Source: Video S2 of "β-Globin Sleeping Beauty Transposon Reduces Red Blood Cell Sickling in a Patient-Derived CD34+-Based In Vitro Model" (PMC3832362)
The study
The authors take CD34+ blood stem cells from the bone marrow of a patient homozygous for the sickle globin gene (βS/βS, 'SS'), deliver a globin gene by nucleofection with the Sleeping Beauty transposon system, grow the cells for 21 days into mature cultured red blood cells, and test how these respond to deoxygenation.

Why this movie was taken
It shows the cells given IHK-βT87Q, a modified β-globin designed to oppose sickling, driven by an erythroid promoter. A companion movie shows mock-treated SS control cells. Sodium metabisulfite (MBS), a deoxygenating chemical, was added to the dish at room temperature in air. Single field, microscope video without a fluorescent marker, shown in grey (colour removed, cropped, compressed). Recorded at 4 frames per second and 300X magnification; played at 12X speed, covering 4 to 12 min after MBS. No clock or scale bar is visible in the frames supplied.

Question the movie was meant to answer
Do the treated red cells change shape after metabisulfite, and if so which cells, when, how quickly and into what forms?

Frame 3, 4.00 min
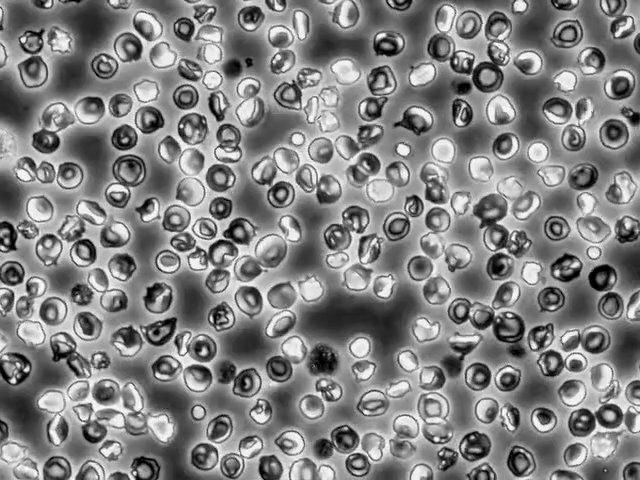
These are red cells grown from a sickle patient's marrow stem cells, packed with haemoglobin and held in shape by a flexible spectrin-actin membrane skeleton. When HbS loses oxygen, the βS valine at position 6 can dock into a hydrophobic pocket on a neighbouring tetramer. After a delay that depends steeply on HbS concentration, fibres nucleate, grow and push the membrane into points, folds or sickles. The T87Q substitution alters that pocket, so tetramers carrying the modified chain should join fibres poorly. Metabisulfite consumes oxygen, testing whether enough of this globin is present in each cell. Expression probably varies, because transposon delivery and integration differ between the founding stem cells.

Four minutes in, most cells still have rounded outlines, many with the central dimple or folded cup of a deformable disc, so extensive fibre growth has not reshaped them. A minority are already pointed, knobbly or scalloped, and a few carry a short tail. With no frame before metabisulfite, these could be early sickling, echinocytes or immature cultured cells. The small compact spheres are probably membrane-poor cells or fragments, and the large, dark granular body is probably a nucleated or dying cell. Long, classic sickles are not evident.

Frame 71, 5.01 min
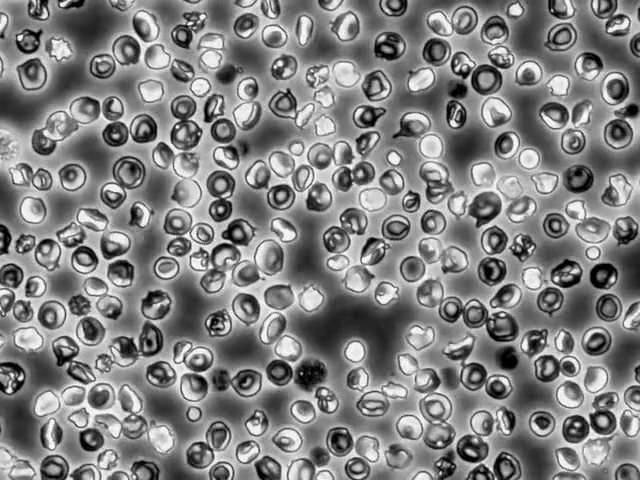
Most of these red cells still behave as flexible discs a minute later. They keep rounded rims, central dimples or folded cups, while drifting and tipping past one another. Any HbS fibres in them are too few or too short to deform the membrane skeleton visibly. This fits T87Q-containing tetramers slowing assembly, but also a normal delay before nucleation or incomplete deoxygenation in a dish open to air.

A small subset is beginning to depart from that pattern. Below the large tailed cell, a few dimpled discs become more angular from about 4.5 min, and elsewhere a few previously smooth rims now show a small point. Growing fibres pressing locally on the membrane could do this, though tilting can also reveal an existing corner. The tailed and scalloped cells largely keep their forms, so those shapes are not simply passing views; their cause remains unresolved. No wave of elongation into sickles has begun.

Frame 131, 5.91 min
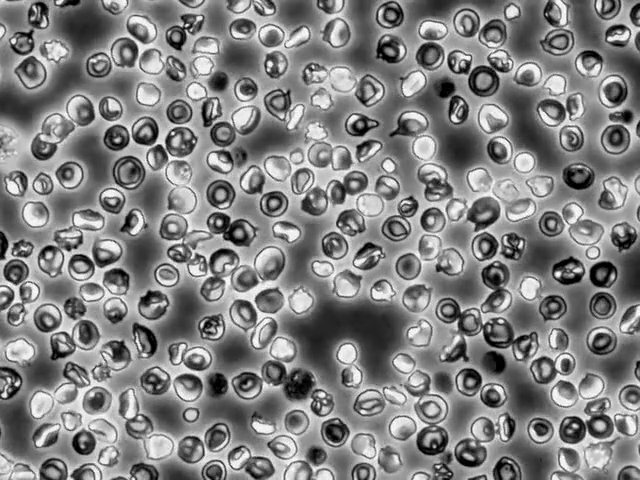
The first abrupt sickling happens in this interval, but in only a couple of cells. In a cluster away from the gap, an ordinary dimpled disc holds its form until about 5.15 min, loses its dimple and pales by 5.24, is a pointed crescent by 5.36 and lengthens a little further by about 5.6. Its touching neighbours stay round. Collapse within about ten seconds after minutes of stability is what rapid fibre growth after a nucleation delay should look like, and the crescent keeps its form while turning, which argues against tilt. Below the granular body, a folded round cell becomes a bright, ragged strip between 5.18 and 5.30 min; the same process is likely, though an edge-on turn could contribute.

Elsewhere most cells keep rounded rims with dimples or folded cups, so any fibres inside them are still too few or too short to overcome the elastic spectrin skeleton. This fits T87Q-containing tetramers slowing assembly, but a long nucleation delay or partial oxygen re-entry would look the same.

Beside the gap, a pale domed cell with one tip shows a second and keeps both; short fibre bundles or echinocytic spiculation are possible. One angular disc below the large tailed cell looks rounder, so its corners were probably tilt or flexing. The tailed cells do not lengthen.

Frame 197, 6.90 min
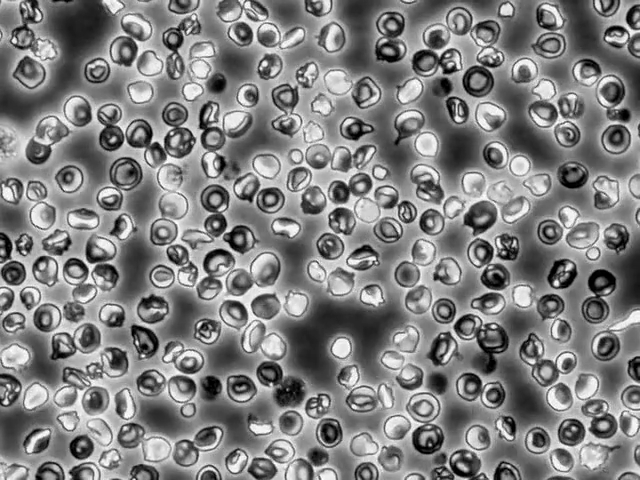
Haemoglobin polymerisation still deforms few of these cells: nearly seven minutes after metabisulfite, most keep round rims with dimples or folded cups, and no further disc clearly collapses in this minute. The early crescent keeps its form, so fibres in that cell appear stable while its neighbours remain flexible. This wide spread in timing is compatible with T87Q limiting fibre growth in most cells, but does not separate that from slow nucleation or incomplete oxygen removal.

A small irregular cell that leaves the smooth sphere at the gap looks oval, then pointed and angular, and its outline keeps changing as it drifts. Release from contact and turning explain this better than progressive sickling.

The two-tipped domed cell keeps its points without drawing out. A dark, crumpled cell beside the gap comes to look like a folded oval, more consistent with tipping than sickling. The long-tailed cell swings its tail around without clear lengthening, so rotation explains that change. A tapered pale body enters at the field edge already elongated, so its shaping was not observed here.

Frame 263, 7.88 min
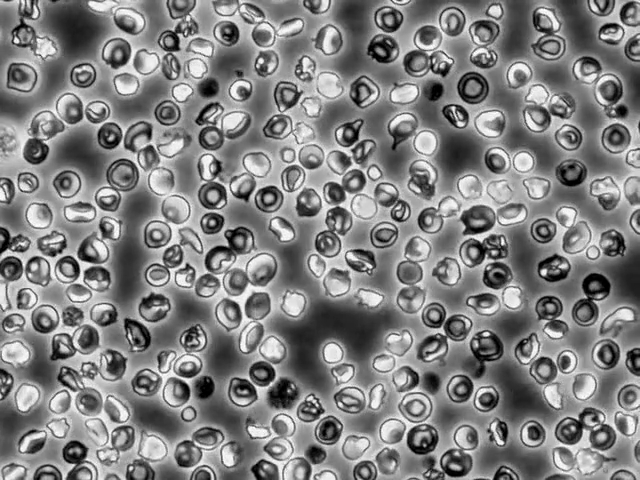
Sickling begins to recruit several cells near the end of this interval, all within about 25 seconds. A dark, rounded cell speckled with bright spots holds its form until 7.55 min, then turns into a pale, irregular, elongated body by about 7.67. Its domed neighbour loses its round outline from 7.64 and is a curved cap by about 7.8, opening toward a crescent, so it is probably sickling too and not simply being tipped by contact. Beside the gap, the two-tipped domed cell loses its dimple and becomes a jagged, elongated body between 7.52 and 7.64 and keeps that form while turning. On the opposite side of the gap, a large pale dimpled disc flattens and becomes notched between 7.73 and 7.88.

Each change takes about ten seconds after minutes of stability, which fits rapid fibre growth after a delay. Paling accompanies elongation in more than one cell, so a change in thickness and orientation as fibres stretch the cell explains it better than sudden haemoglobin loss, though lysis of the speckled cell is not excluded.

Most cells still keep the rounded rims and dimples of flexible discs. This is compatible with T87Q, but slow nucleation or incomplete oxygen removal would look the same. The large tailed cell tips and the smaller one swings its tail, without clear lengthening. The tapered body from the field edge shows a curved, already elongated shape.

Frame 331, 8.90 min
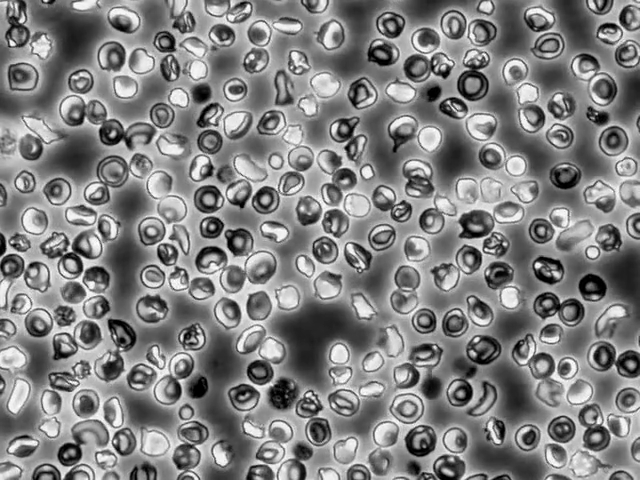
Fibre growth is now overcoming the membrane skeleton in a scattered set of about ten cells, each at its own moment. To one side of the gap, a dimpled round disc turns slightly angular by 8.39 min and is a sharp crescent by about 8.52, a textbook sickle. A notched, domed cell at the gap becomes a pointed wedge between 8.07 and 8.21 min, then pales and lengthens. At nearly the same time, a pointed disc becomes narrow and waisted, and a folded pale cell elsewhere opens into a broad arch. A large pale cell becomes a spindle from about 8.3 min, a broad dimpled one draws out at about 8.8, and several others elongate.

Most of these changes take about ten seconds or less after minutes of little change, and neighbours stay round. That fits a variable nucleation delay followed by rapid fibre growth, with the delay probably differing with HbS concentration, oxygen and T87Q content. Tilting could explain one case, but hardly so many persistent changes. The cap-like cell from the previous minute has opened into a curved arch, which supports sickling there too. Most cells still keep rounded rims, so any protection is partial across the population.

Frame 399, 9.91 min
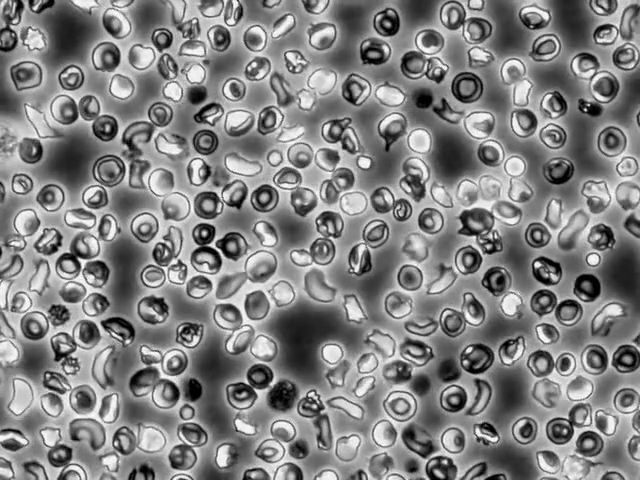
Sickling is now recruiting cells about twice as fast as in the previous minute, with nearly twenty converting, still one at a time. A spiky cell becomes a pale, curved body by 9.06 min and draws out further into a tapered spindle by about 9.57, so fibres probably keep lengthening after the first collapse. A dark round cell turns into a rod between about 9.0 and 9.2 min. Beside the gap, a pointed dome barely changes until about 9.6 min, then is a bent, dimple-free form by 9.75, while a dimpled oval loses its dimple and narrows into a strip between about 9.5 and 9.65.

A disc right of the gap is round until 9.69, flattens around its dimple and is a bent, kidney-shaped body by 9.87. The bending and loss of the dimple fit fibre growth better than tipping edge-on. Late in the interval two dark, dimpled cells begin to lose their rounded form. The crescent formed at about 8.5 min persists, which argues for stiff fibres over tilting.

Many immediate neighbours remain round and dimpled, so local oxygen alone probably does not set the timing; haemoglobin concentration and T87Q content per cell are likelier contributors. Round cells still predominate, but protection looks increasingly incomplete or delayed, and the control is needed to measure it.

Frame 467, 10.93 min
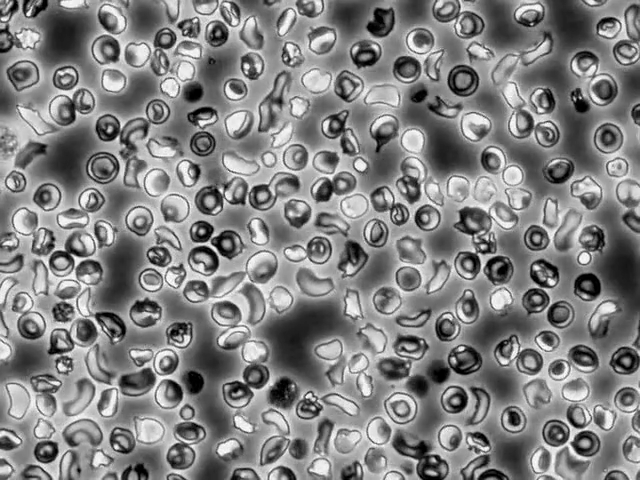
Sickling continues at about the same brisk rate as in the previous minute, with nearly twenty more cells converting at separate moments, as expected if many cells are reaching the end of their nucleation delays. A lobed, round cell above the gap turns angular by about 10.27 min and is a bent, elongated body by about 10.36. An oval beside the gap becomes a crescent between 10.45 and 10.6 min, while a dimpled disc elsewhere draws out into a jagged strip from about 10.35. Far from the gap, a dimpled disc turns into a smooth arch between 10.25 and 10.4, and another cell becomes a sharp crescent at about 10.88. The new forms persist, consistent with stiff fibres.

The outcomes differ: two dark cells become ragged and notched by about 10.3 min, and a narrow, pointed cell is a dark, many-cornered body by about 10.8. Several growth centres could pull a membrane into such shapes, whereas fewer, aligned bundles would favour crescents.

The smooth, bright cell at the gap becomes a rounded triangle by about 10.5 min, so a featureless round cell can still hold enough HbS to sickle. Many dimpled discs remain, and the large tailed cell keeps its form; T87Q protection is uneven or delayed at best.

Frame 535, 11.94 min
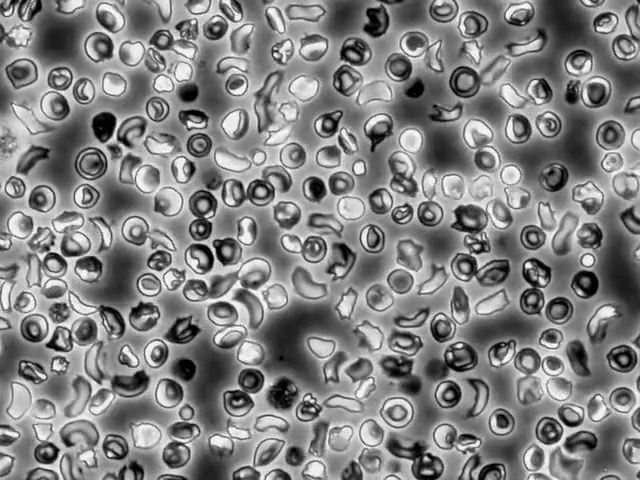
Fibre growth still takes over new cells one by one, but more slowly: about ten convert in this minute, roughly half as many as in each of the previous two. The cells with shorter nucleation delays may mostly have sickled already, leaving a more resistant remainder. A dark, blocky cell left of the gap becomes jagged and elongated by about 11.15 min, and a dimpled oval far from it collapses into a dark, narrow body at about 11.0. Above and to the side of the tailed cells, a bright-spotted round cell becomes a pale crescent between 11.28 and 11.43. Right of the gap, a pale lobed cell becomes a long strip between 11.55 and 11.7.

The process has not stopped, since several cells change close together at 11.84–11.94 min: a dark round cell beside that strip turns lemon-shaped, a dimpled disc elsewhere bends into a curved body, and another turns uniformly dark and pear-shaped within seconds. That last change probably reflects dense collapse, though tipping is possible. Abrupt, scattered conversion still fits variable nucleation delays.

Many discs remain round and dimpled, including immediate neighbours of sickled cells, and earlier crescents persist. Why these cells stay round, and how much T87Q contributes, the mock-treated control must help to show.

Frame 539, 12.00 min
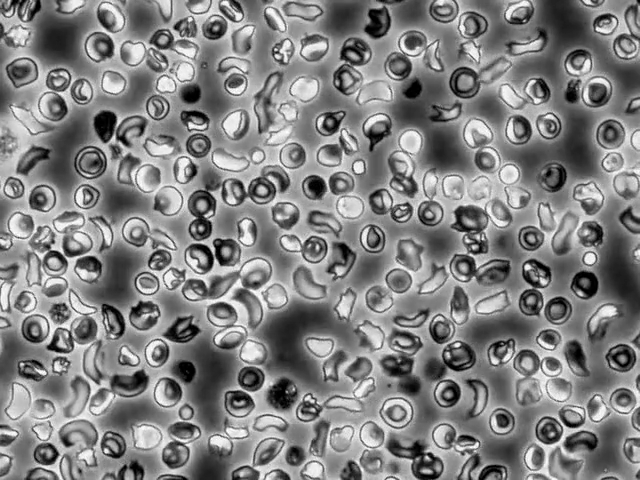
No further cell clearly sickles in these last four seconds. The round discs keep their dimples, and the crescents, spindles and jagged cells hold their forms while drifting slightly, as expected if stiff HbS fibres are bracing them. Single conversions took about ten seconds, so this pause is too short to indicate a plateau.

The recording ends with a mixed population: many discs still look flexible beside sickled neighbours. A few cells sickled before about eight minutes, the first at about 5.2, then many converted abruptly and separately, into curved, tapered or many-pointed forms. Variable nucleation delays followed by rapid fibre growth explain this best.

In the companion mock-treated movie, the same abrupt conversions begin at about 5.4 min, reach roughly half of the cells by about eight minutes and most by twelve. The treated population therefore sickles later and less completely. T87Q would do this, but the globin is not labelled: low haemoglobin concentration, fetal haemoglobin or residual oxygen could also keep a cell round, and the mock field holds fewer cells, which might change how fast metabisulfite clears the oxygen.

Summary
These are mature red cells grown from a sickle patient's marrow stem cells. After metabisulfite removes oxygen, HbS can polymerise following a concentration-dependent delay, and growing fibres deform the spectrin-supported membrane. T87Q-containing tetramers should join fibres poorly. From 4 to about 7.5 min, almost all cells kept their outlines; a minority were already pointed or scalloped. The exceptions came early: a dimpled disc became a crescent at 5.15–5.36 min, and a folded cell became a strip at about the same time. Four more collapsed together at 7.5–7.9 min. Conversions then rose to nearly twenty a minute between about 8.9 and 10.9 min and fell to about ten in the last minute, without stopping. Each was abrupt and separate. Cells became crescents, spindles, strips or jagged bodies, and the new forms persisted, as expected of stiff fibres rather than tilting. About 60 of roughly 200 cells followed had changed by 12 min. Many discs, including immediate neighbours of sickled cells, were still round. Slow, variable nucleation followed by rapid fibre growth explains this best, although fibres, oxygen and T87Q were not directly observed.

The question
Yes, some treated cells change shape, mostly after about 8 min. They are scattered individuals, about three in ten by eye, and many start as ordinary discs. Clear cases usually convert within about ten seconds, though one kept drawing out for about half a minute. The 4.00 min frame shows mainly discs, 5.91 the first crescent, 7.88 a small cluster of new conversions, 10.93 many altered cells and 12.00 a mixed population. The movie answers which cells, when and into what forms fairly clearly up to 12 min. The first 4 min and the later outcome are missing, and drift and tilt obscure some cells.

The mock-treated companion movie supplies the comparison. Its first cells convert at a similar time, about 5.4 min, but the bulk follow within two minutes: roughly half have changed by about 8 min, against about 3% here, and about seven in ten by 12 min. Counts of round outlines agree, falling by more than half in the control and by about 12% here. The treated cells thus sickle some three minutes later and less often. That fits T87Q lengthening the delay in many cells, but it is one field of each, the counts are by eye, and the control field has about half as many cells, so metabisulfite may have deoxygenated it faster.

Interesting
1. Neighbours sharing nearly the same medium convert minutes apart or not at all, and the earliest treated cell is as quick as the earliest control cells. Some treated cells may carry little or no T87Q globin; haemoglobin concentration or chance nucleation could also set the delay. I am confident of the asynchrony, not its cause. Test: measure each cell's delay under controlled oxygen, then its T87Q, HbS and HbF content and haemoglobin concentration. Repeating deoxygenation on the same cells would separate chance from fixed differences.

2. Some cells become smooth crescents, others many-pointed. Few aligned fibre domains versus several growth centres could explain this. The diversity is clear; the mechanism is a guess. Test: polarisation imaging of fibre domains during conversion, or electron microscopy afterwards, at different deoxygenation rates.

3. An early abnormal outline need not foretell sickling: the smaller long-tailed cell and a spiky pale cell largely keep their forms while ordinary discs convert. Earlier membrane or maturation defects could be responsible. I am moderately sure, from few cells. Test: image before metabisulfite, then reoxygenate, with maturation and membrane-skeleton markers.

